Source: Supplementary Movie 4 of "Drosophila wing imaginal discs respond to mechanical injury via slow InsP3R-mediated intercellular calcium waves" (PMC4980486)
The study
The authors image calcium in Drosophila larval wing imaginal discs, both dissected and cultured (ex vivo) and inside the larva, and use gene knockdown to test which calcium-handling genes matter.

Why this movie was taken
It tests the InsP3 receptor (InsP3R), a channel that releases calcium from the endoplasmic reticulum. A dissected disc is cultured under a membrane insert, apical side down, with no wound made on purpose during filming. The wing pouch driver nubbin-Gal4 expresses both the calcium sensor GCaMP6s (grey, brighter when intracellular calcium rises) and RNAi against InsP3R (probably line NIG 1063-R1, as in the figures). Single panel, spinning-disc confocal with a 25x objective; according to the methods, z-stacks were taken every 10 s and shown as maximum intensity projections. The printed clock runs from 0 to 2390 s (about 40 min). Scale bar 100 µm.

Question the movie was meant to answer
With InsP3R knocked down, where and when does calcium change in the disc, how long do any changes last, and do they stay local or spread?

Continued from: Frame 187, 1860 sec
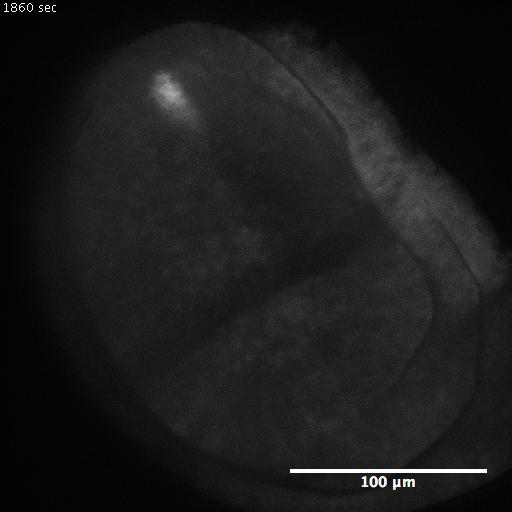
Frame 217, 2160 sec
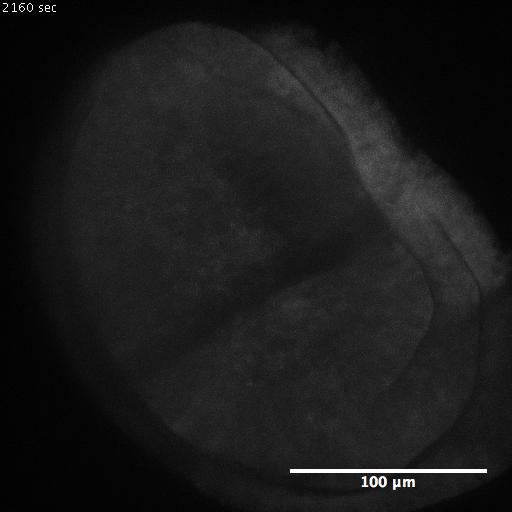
The group that was still recruiting neighbours at 1860 s stalls at once and clears its calcium quickly. By 1870 s it is already dimmer and no wider, and it shrinks at each step to a faint patch by 1910 s, nearing baseline at 1960 s. Pumps removed most of this load in under a minute, so the clearing machinery still works late in culture. At 2010–2030 s a weak spot peaks within the same site, probably a small second release. Briefly at 1890–1900 s another small spot lights elsewhere in this pouch half, near the place where the group that fired at 220 s had been.

From 1990 s a separate streak of cells, about 15–20 µm long, fires at the pouch edge, at the end of the central dark band far from the bordering fold. It peaks at 2000 s and is nearly at rest by 2040 s. A weaker response near the band's other end rises and fades over the same 20–30 s; more than 100 µm of quiet tissue separates them, so the timing may be chance. At 2100 s a dim, blurred rise appears just outside the opposite pouch half, probably in out-of-focus margin or fold cells, and is gone by about 2140 s. Nothing links these sites. Depleted InsP3R may explain why responses stay small.

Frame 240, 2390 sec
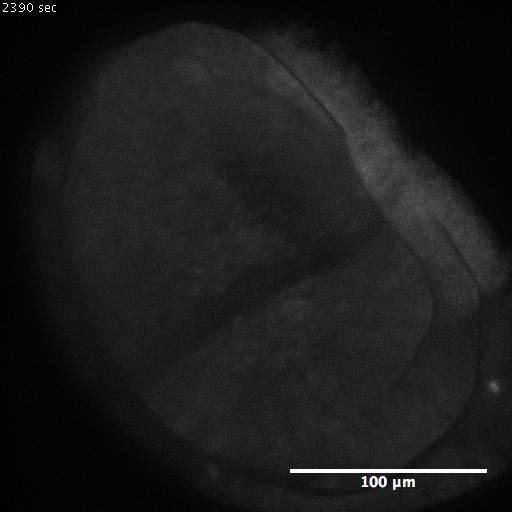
The pouch cells keep firing sporadically to the end of filming, and no response crosses the tissue. At 2240 s a group within the central dark band raises its calcium across about 13–15 µm, with a weaker patch on the side facing the opposite half; it grows slightly by 2250 s, then dims. At least some cells in that band therefore carry working GCaMP6s, and the weaker patch may be neighbours that received InsP3 or calcium. Only faint traces remain by 2280 s. Small, weak spots about 20 and 90 µm away at 2310 s have no visible link to it.

A diffuse rise appears near the pouch edge at 2320 s and thins by 2360 s. At 2340 s a streak of cells lights where the dark band meets the bordering fold, about 125 µm from the streak seen at the band's opposite end at 2000 s, and is near rest by 2390 s. A dim rise outside the opposite half returns at 2340 s close to its place at 2110 s and persists, so that site may be prone to repeat. One cell flashes near the outer fold at 2390 s.

Across 40 minutes, InsP3R-depleted tissue thus still makes local, mostly brief transients. In the study's ex vivo disc showing waves, presumably without this knockdown, broad calcium waves return about every 10–12 minutes; none appears here in more than three times that interval. That supports InsP3R as the relay for waves, while residual receptor or calcium entry could supply the local events.

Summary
Wing pouch cells normally release calcium from the endoplasmic reticulum through InsP3R; pumps then clear it, and gap junctions can share the signal with neighbours. Here cells carrying GCaMP6s and InsP3R RNAi still raised calcium sporadically for 40 minutes. Three groups were already active at 0 s; two cleared within about a minute, the third more slowly. Others then fired in the pouch interior, at its margin and in the folds.

Spread was short. One group grew to about 37 µm by 350 s and 40 µm by 370 s. Another began as one cell-sized spot at 390 s, advanced at roughly 0.3–0.8 µm/s, and stalled near 23–25 µm by 430 s, with its source still brightest. A second group about 60 µm away probably started independently.

Activity declined. By my count about 24 distinct transients began in the first 800 s, 12 in the next 800 s and 10 in the last 800 s, and the average active area fell far more. Later groups at 980, 1120, 1320, 1630, 1850 and 2240 s also stayed local. At 2390 s the pouch was nearly at rest.

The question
The movie answers the descriptive question clearly. Calcium rises at scattered sites throughout filming, mostly for about 20 s to two minutes, with fainter tails lasting minutes. Responses range from one cell to about 40 µm, and no wave crosses the pouch. Frames at 0, 430 and 1350 s show local activity; 190 and 2390 s show the near-resting pouch between events. The sequence from 390 to 430 s best shows limited recruitment and stalling.

What InsP3R does comes from comparison. In Supplementary Movie 1, an ex vivo disc presumably without this knockdown, broad waves return every 10–12 minutes and up to about 70% of the tissue is active at once; here the comparable figure never exceeds about 5%. That supports a need for InsP3R in waves, though it is one disc of each kind and I have no measure of knockdown. In other work, the InsP3R and store-operated entry blocker 2-APB stopped disc waves but not local spikes (PMC5317010). The local events here could therefore arise without InsP3R, or from residual receptor.

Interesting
1. Two interior groups stalled at similar widths, about 20–25 µm. The older group's source and neighbours then dimmed nearly in proportion at first. A messenger may dilute through gap junctions without being regenerated. In the Innexin2-knockdown movie calcium rises mostly in scattered cell-sized flashes, which fits gap junctions linking the cells of these groups. I am moderately confident in the stalling, less in the cause. Faster imaging, combined InsP3R and Innexin2 knockdown, and caged InsP3 could test it.

2. A few sites fired more than once. An interior spot lit at 820 and 1630 s, a fold cell at about 1510 and 1670 s, and the 340 s group began where a flash lit at 200 s, each pair within about 5 µm. Such close repeats are more frequent than random placement predicts, although the numbers are small and looser repeats are not. Local mechanical stress, stronger receptor activation or weaker knockdown could explain them. Confidence is moderate. Longer recordings with segmented cells, compared with InsP3R staining, would help.

3. Clearance times differ: the 1850 s group nearly cleared by 1910 s, whereas the oldest interior group kept a faint excess for about ten minutes before returning to its earlier baseline. Since those cells showed no excess beforehand, this is a slow calcium tail and not fixed mottling. Pumping or continued entry may vary. SERCA inhibition and calcium-free medium could separate them.

